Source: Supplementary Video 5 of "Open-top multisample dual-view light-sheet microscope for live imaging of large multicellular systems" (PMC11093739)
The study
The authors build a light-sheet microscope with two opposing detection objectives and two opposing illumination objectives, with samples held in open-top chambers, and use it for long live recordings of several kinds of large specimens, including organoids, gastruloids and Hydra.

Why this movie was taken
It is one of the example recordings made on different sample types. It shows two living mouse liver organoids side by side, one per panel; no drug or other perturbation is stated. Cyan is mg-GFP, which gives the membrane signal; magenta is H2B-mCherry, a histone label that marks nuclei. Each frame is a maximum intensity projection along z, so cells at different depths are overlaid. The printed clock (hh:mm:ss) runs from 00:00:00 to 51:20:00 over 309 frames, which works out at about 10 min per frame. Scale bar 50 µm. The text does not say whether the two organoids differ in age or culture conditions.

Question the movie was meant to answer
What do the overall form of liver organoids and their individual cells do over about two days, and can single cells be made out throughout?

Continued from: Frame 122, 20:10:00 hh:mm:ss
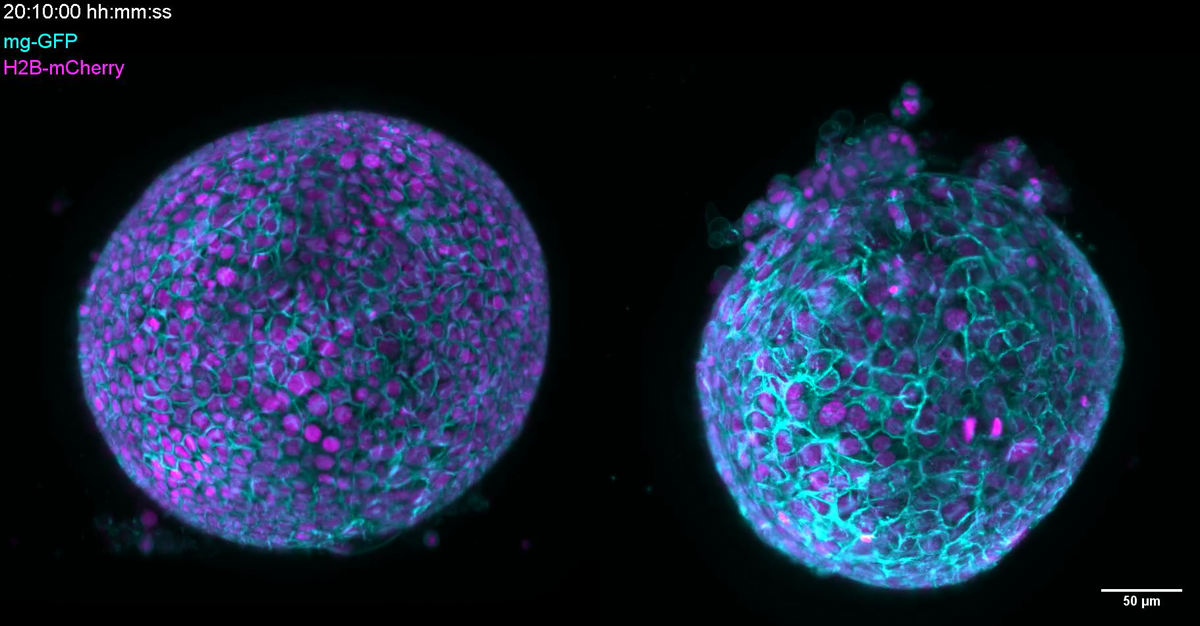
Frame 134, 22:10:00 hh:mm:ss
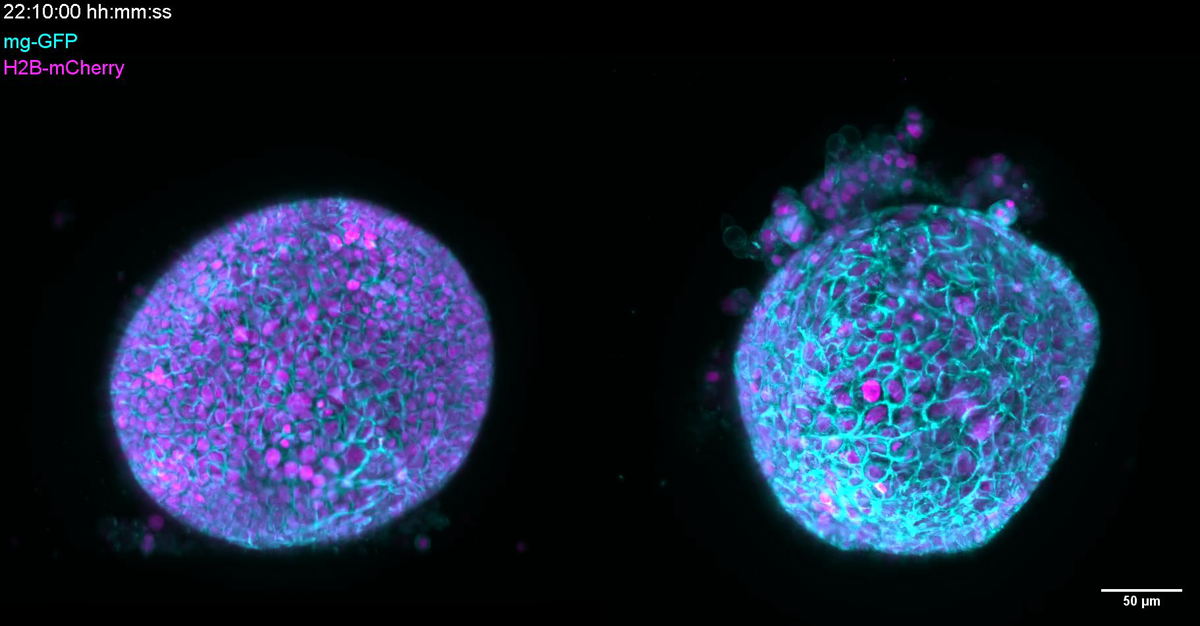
The first organoid stretches to about 296 µm wide, then vents between 20:30 and 20:40, falling to about 211 µm: a volume loss near 64% if depth follows. Its rim again turns to dense radial stripes as cells recoil into columns. It refills to 238 µm by 22:10, adding fluid only slightly more slowly than before, so pumping survives once more. The larger peak therefore postponed leakage rather than ending it. It also bottoms out larger than after the 12:40 collapse, perhaps because the wall has more cells or fluid loss stopped sooner.

The second organoid leaks twice, each time within ten minutes: width drops from 267 to 230 µm at 20:20, recovers to 270 by 22:00, then falls to 227 at 22:10. Each leak costs about 40% of its volume. Its last three leaks all begin between 265 and 270 µm, suggesting that this wall now opens at a fairly reproducible stretch, unlike the first organoid's variable peaks. Polygons open and crowd again with each cycle. A cell low on the near face divides around 21:20, its condensed chromatin splitting into two bodies, while a neighbouring nucleus turns compact and bright, possibly preparing to divide.

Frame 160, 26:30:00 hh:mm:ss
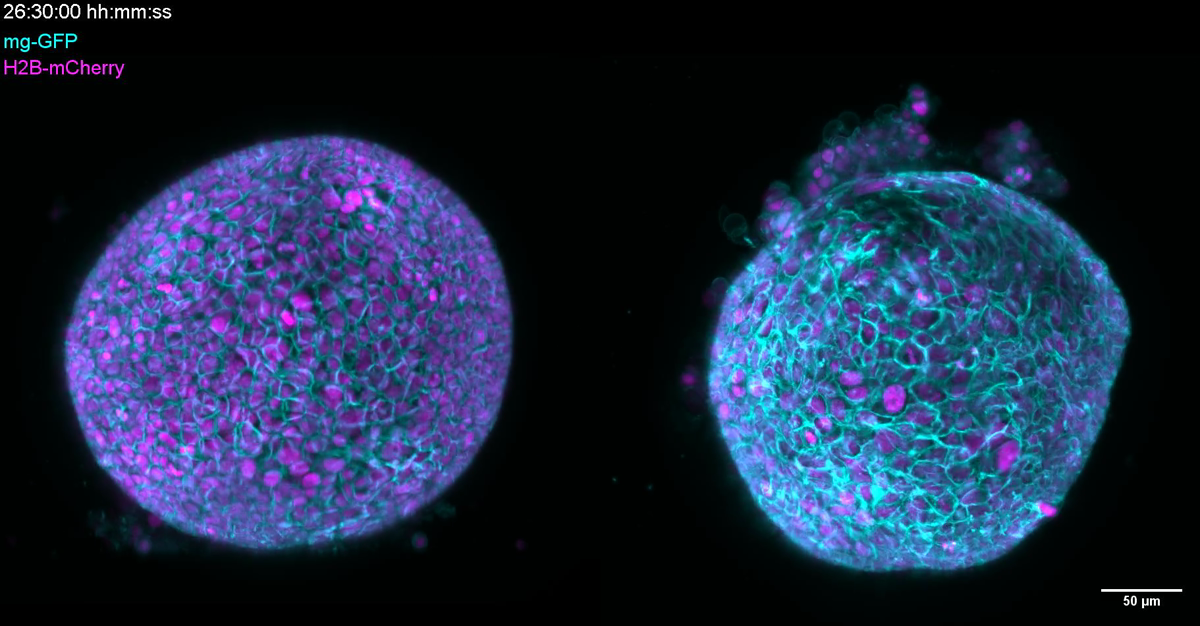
The first organoid refills without a visible leak, while the second stretches past its earlier limit and then vents. The first widens steadily from about 238 to 279 µm, a roughly 60% volume gain if depth follows. Its crowded membrane patch near the base opens and polygons spread around persisting nuclei, as expected of flattening cells. It adds fluid about a quarter more slowly than in the last refill, and still more slowly toward the end, so pumping may have weakened, back-pressure may be rising or a small leak may persist.

The second organoid climbs from about 227 to 281 µm by 25:00, so my proposed leak threshold near 265 µm does not hold. It then loses fluid in two sudden steps, at 25:10 and 25:40, reaching 254 µm with a third of its volume gone, and regains 262 µm by 26:30. Stopping and starting again fits an opening that closes before the wall is fully relaxed. Its outer clusters again stay behind as the wall retracts, favouring anchorage in the gel. The bright nucleus I thought might divide remains single, now broad and mottled, so it was probably in interphase. Elsewhere a cell on the near face divides near 22:50, and one at the lower rim condenses its chromatin from 26:10.

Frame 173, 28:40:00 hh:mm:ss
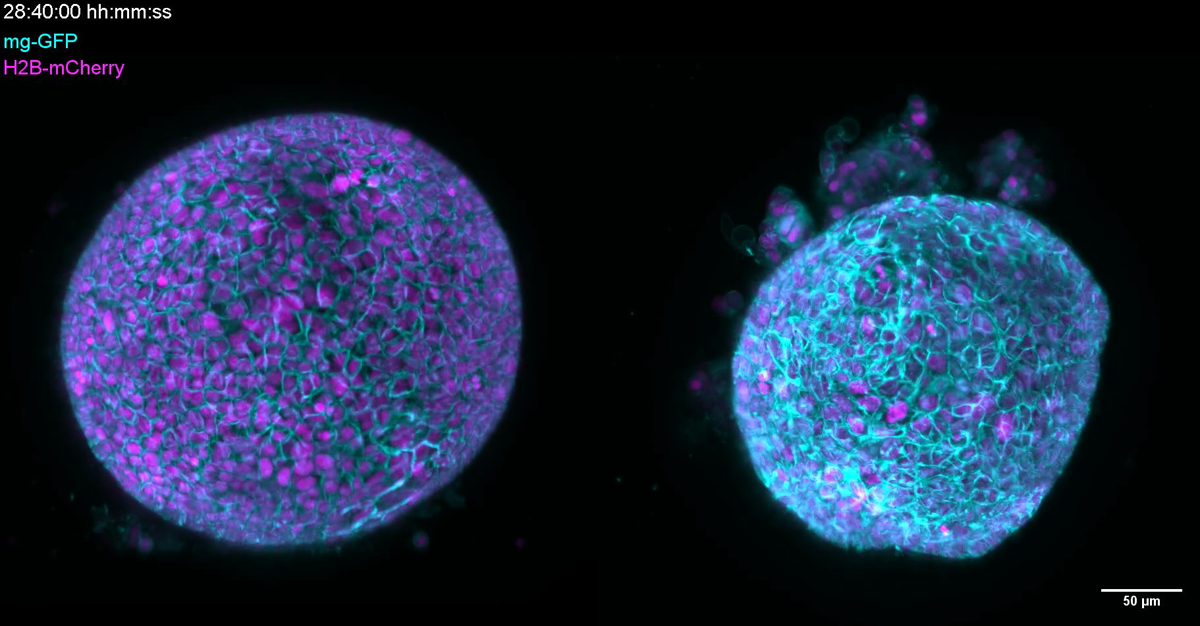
The second organoid leaks twice while the first fills ever more slowly. At 26:40 the second's width drops from about 262 to 237 µm, nearly 30% of its volume if depth follows. It refills to about 269 µm by 28:20, slips slightly at 28:30, then vents to 234 µm at 28:40, losing about a third. Leaks from the 260s suggest its wall has become prone to opening again after tolerating 280 µm, perhaps through weakened junctions. Its large bright near-face nucleus persists as membranes recrowd, so the same cells recoil.

Division continues in the stretching wall. On the upper near face, a broad nucleus at 27:40 becomes ragged condensed chromatin at 27:50, a metaphase plate in a rounded cell at 28:00 and two separating masses at 28:10, with daughter nuclei at 28:20. The condensed cell at the lower rim splits in two at 26:50.

The first organoid widens only from about 279 to 287 µm, adding fluid about 30% more slowly than in the previous interval. Back-pressure from the stretched wall, slow seepage or weaker pumping could explain this. Its basal membrane-rich patch opens into large, elongated polygons, so strain is locally uneven.

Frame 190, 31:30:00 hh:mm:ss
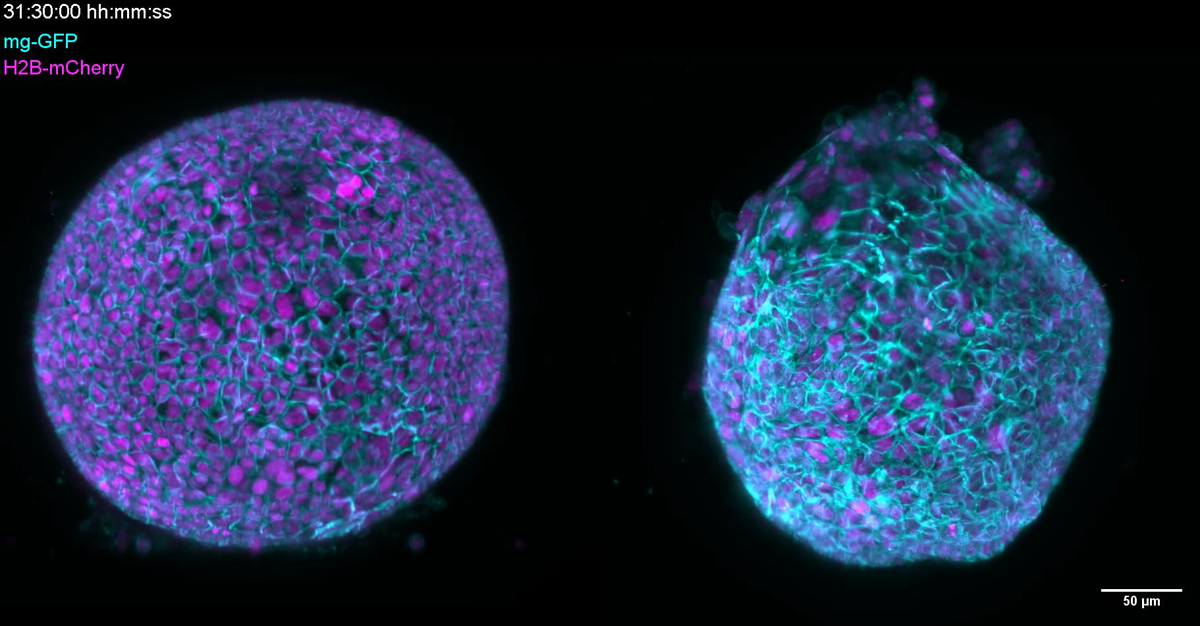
The second organoid refills and then vents again, this time staying pinned at its top. Its width climbs from about 234 to 275 µm by 31:10 as the upper wall pushes into the outer clusters, then drops to 253 µm at 31:20, a loss of about a quarter of its volume if depth follows, and holds there ten minutes later. The flanks retract into straight slopes while the peak remains among the clusters, so wall and clusters probably now adhere, unlike the earlier separation. Membranes are sparse and nuclei large in this tented region, consistent with strongly stretched cells, though overlying cluster cells could contribute.

At least three near-face cells divide. Just below the large nucleus, a chromatin plate at 28:50–29:00 separates at 29:10; an upper cell with a plate at 29:00 has parted by 29:20; another, condensed at 31:00–31:10, is two bodies at 31:20 as the wall recoils, so deflation does not stop it. A small dense body above persists throughout the interval, too long for ordinary mitosis, and is more likely dying chromatin.

The first organoid reaches about 296 µm by 30:20 and then nearly holds, so inflow probably balances seepage or back-pressure. It leaked from this size at 20:30, but does not collapse here.

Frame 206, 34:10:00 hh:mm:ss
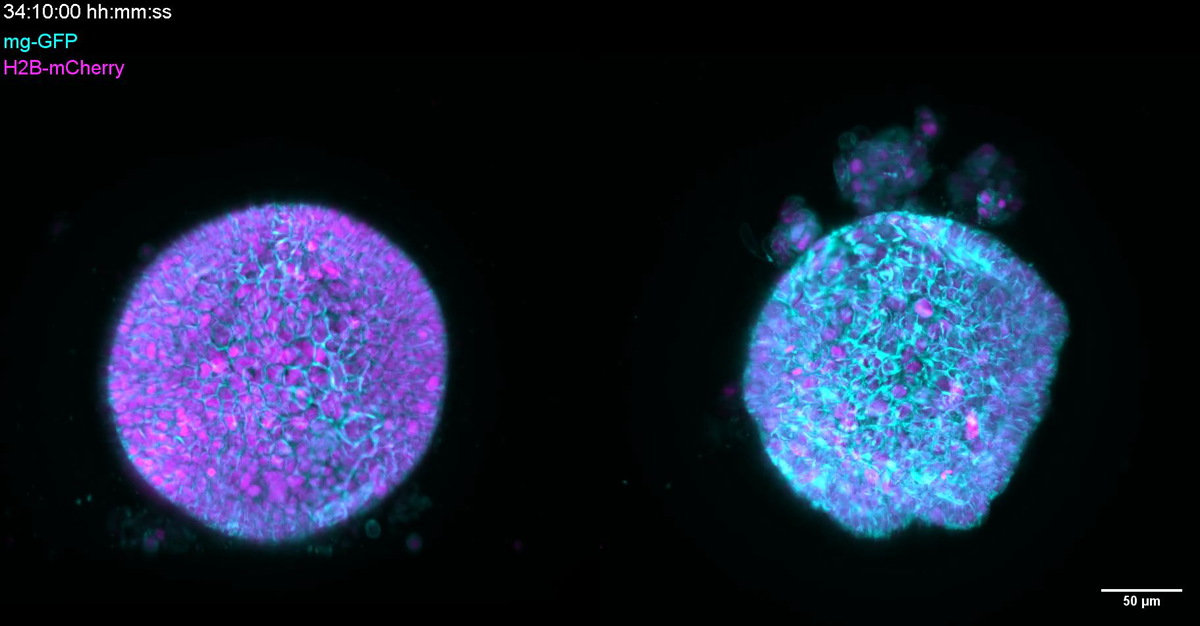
The first organoid finally vents, then almost fails to refill. Between 31:40 and 31:50 its width falls from about 296 to 206 µm, roughly a two-thirds volume loss if depth follows. The bright nuclei near its top draw together and survive, while rim cells become radially aligned columns. Over the next two hours it widens only to 212 µm, gaining fluid at about a fifth of the rate after the 20:30 leak. Back-pressure should be low in this relaxed wall, so weaker pumping or a leak that has not resealed is more likely. One large, membrane-bright ring on the lower near face persists, perhaps a broad cell or cell group that recoils less.

The second organoid keeps cycling. At 31:40 its tented top lets go and it loses another third of its volume, reaching 227 µm; it refills to 274 by 34:00, then drops to 198 within ten minutes, losing about 60%. Its pumping and resealing evidently persist. The upper wall pulls cleanly away from the outer clusters, touches them again while swelling and separates once more, so the adhesion I proposed was weak or merely contact. One near-face cell completes division around 33:00. The two cysts collapsed within ten minutes of each other here, but no earlier leaks coincide so closely in size, so this is probably chance.

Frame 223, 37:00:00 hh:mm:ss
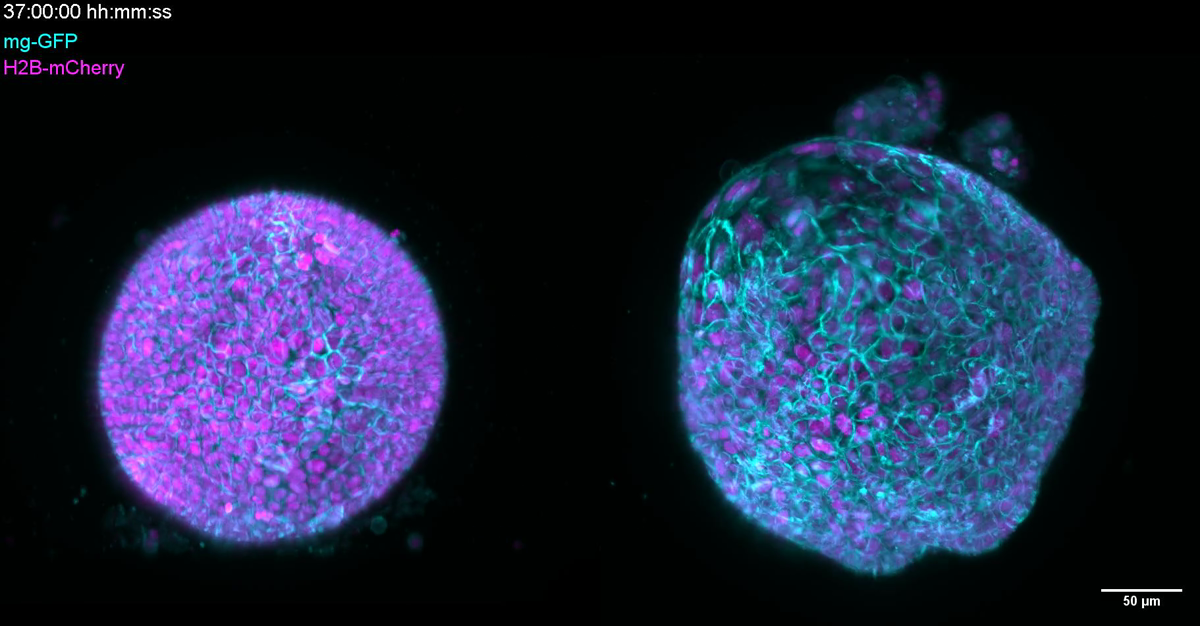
The second organoid refills with its wall yielding unevenly, while a run of neighbouring cells divides. Its width rises from about 198 to 267 µm by 36:50, a volume gain of about 2.6-fold if depth follows, before slipping to 260 µm at 37:00. Late growth bulges the upper shoulder beside the outer clusters, where the rim thins, membranes become sparse and nuclei broad. Cells on the lower near face stay smaller and closer together. The same luminal pressure therefore strains cells differently, probably because wall thickness or actomyosin stiffness varies.

Among the smaller cells, one forms a metaphase plate at 35:20–35:30 and separates at 35:40; its neighbour has a plate at 35:50 and separates at 36:00; a third holds a plate at 36:10–36:20 and separates at 36:30. A fourth, nearby, shows two parting bodies at 36:50. Division thus proceeds in a wall under rising tension and helps keep this region finely divided, though one cluster cannot show that stretch triggers it.

The first organoid widens only from 213 to 217 µm, gaining roughly a tenth in volume. Its packed cells remain columnar at the rim, five hours after collapse. Its smooth, round outline argues against a slack, open wall, so weak pumping or slow seepage now seems likelier than a gaping tear.

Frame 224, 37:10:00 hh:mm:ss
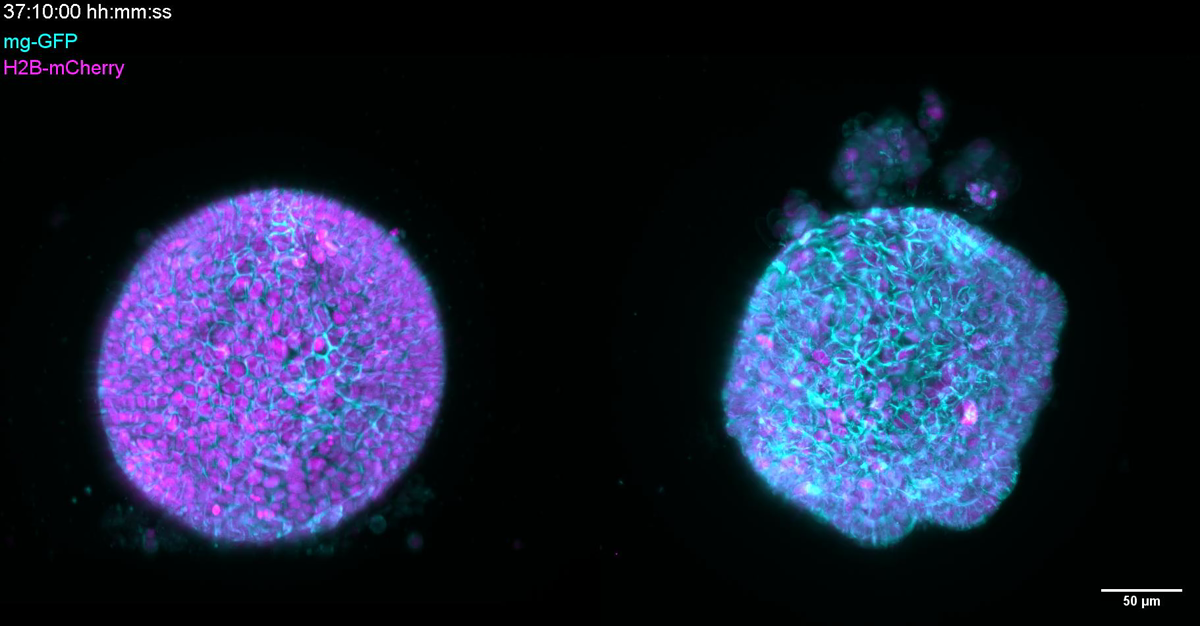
The second organoid abruptly vents, deepening the slight loss just before. In ten minutes its width falls from about 260 to 209 µm, and it loses roughly half its volume if depth follows. The wall probably opened briefly at a junction, though no gap is visible.

Recoil is greatest where strain had been greatest: the thin upper shoulder drops roughly 40 µm and its sparse membranes crowd and brighten, whereas the base rises only about 20 µm. A star-shaped meeting of membranes on the near face persists, so the same cells contract together. The lower wall is now scalloped with radial membrane stripes, as expected if columnar cells also buckle slightly.

The outer clusters stay behind and round up, so the swollen wall had probably been squashing them. One intensely bright chromatin body appears on the lower near face. At about 10 by 16 µm it is bulkier than the metaphase plates seen earlier, and a similar bright spot appeared there when the wall collapsed at 34:10, so it is more likely a large nucleus made brighter by recoil and stacking than a new mitosis.

The first organoid holds at about 217 µm, its slow refill unaffected.

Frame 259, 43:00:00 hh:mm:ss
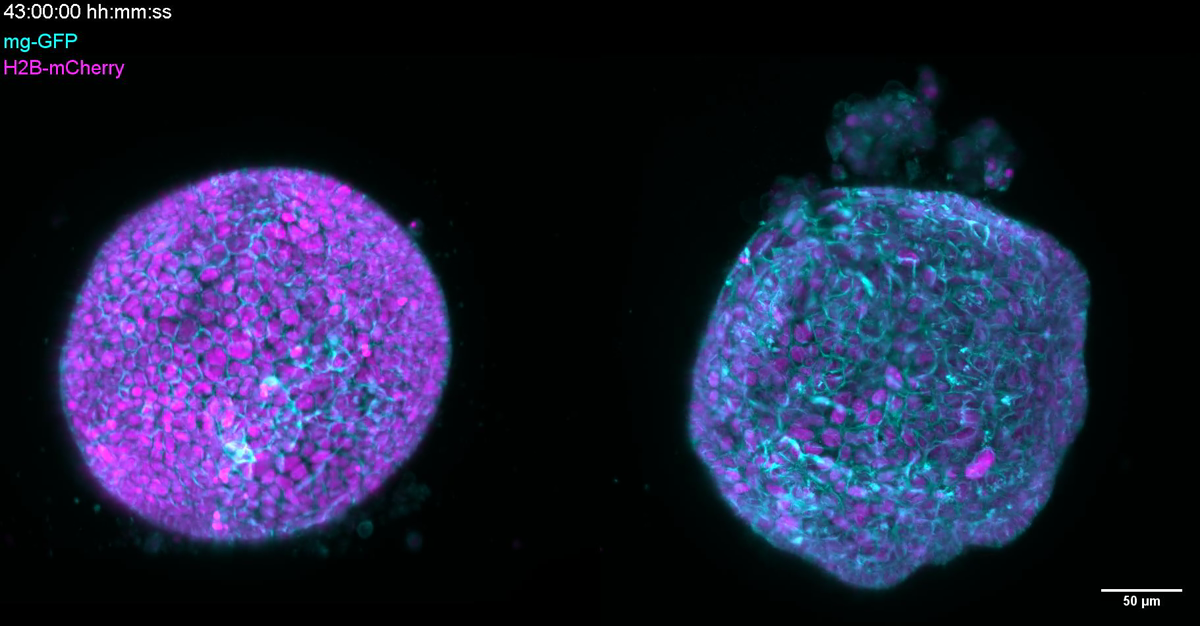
The second organoid refills quickly, then vents in steps that leave the thin shoulder swollen longest. Its width climbs from about 209 to 270 µm by 39:20 as the shoulder balloons beside the outer clusters, where membranes are sparse and nuclei broad. It then loses fluid at 39:50, 40:10 and 40:20, together over half its volume if depth follows, reaching 211 µm. At 40:10 the rest of the wall has already drawn in and recrowded while the shoulder still stands out as a thin blister; only at 40:20 does it collapse. The thicker wall probably contracts first and squeezes fluid into the most compliant part, though the leak site stays unseen. It regains 266 µm by 42:30, then loses almost 30% at 42:40.

The lower wall stays scalloped even when well filled, so simple recoil of columnar cells, as I suggested, cannot fully explain it; local stiffness or crowding may contribute. The bright chromatin body seen at 37:10 keeps its shape until 37:40 and never splits, arguing against mitosis. A similar body brightens with the next collapse. Elsewhere a cell divides near 38:20.

The first organoid widens steadily from 217 to 243 µm, so it still pumps, but weakly. Expansion is lopsided, and a persistent membrane-bright knot emerges low on its near face, perhaps extruding or folded cells.

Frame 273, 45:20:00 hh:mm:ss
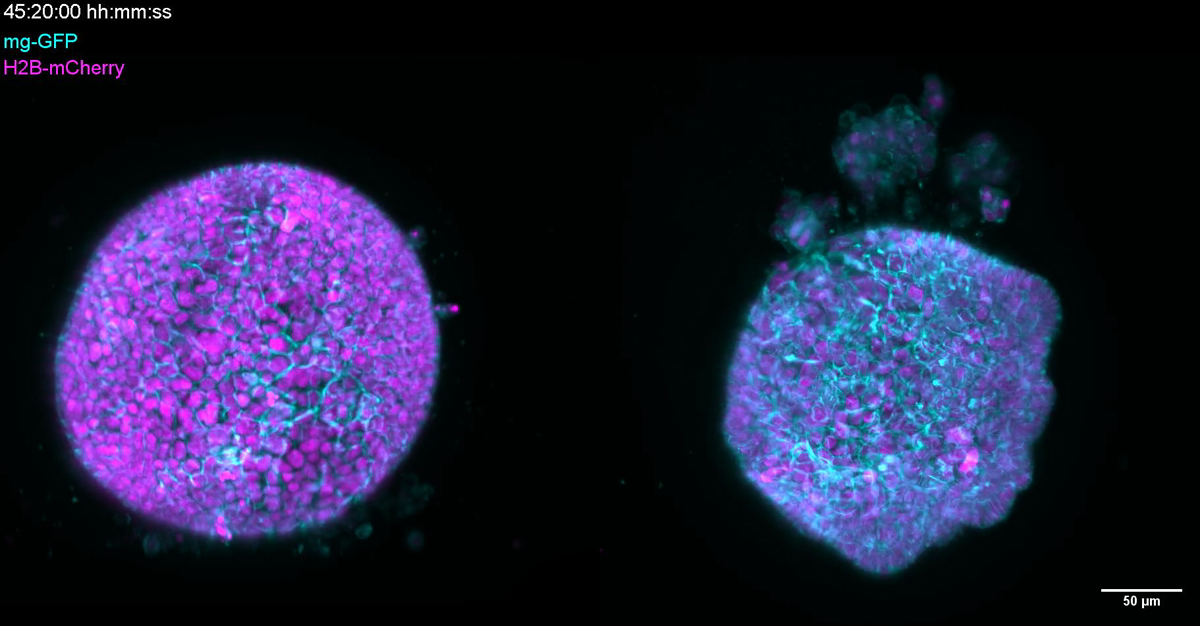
The second organoid completes another vent-refill-vent cycle, so its pumping and resealing still work after 45 hours. Its width falls from about 249 to 211 µm at 43:10, roughly 40% of its volume if depth follows, then climbs to 260 µm by 45:10. In the next ten minutes it drops to 204 µm, losing about half.

Before that second leak, the upper shoulder beside the outer clusters again balloons, with a very broad, flattened nucleus at its rim; the top then falls more than the base rises. The scallops become shallower as the wall fills and deepen as it recoils, so buckling probably adds to a fixed difference in wall stiffness. A bright, elongated chromatin body on the lower near face lasts most of the interval, too long for ordinary mitosis; it could be a large, perhaps polyploid nucleus, or an arrested or dying cell.

The first organoid stays near 240 µm wide, so weak inflow now probably balances seepage or back-pressure. A small chromatin-bright body sits outside its flank from 43:50, perhaps an expelled cell.

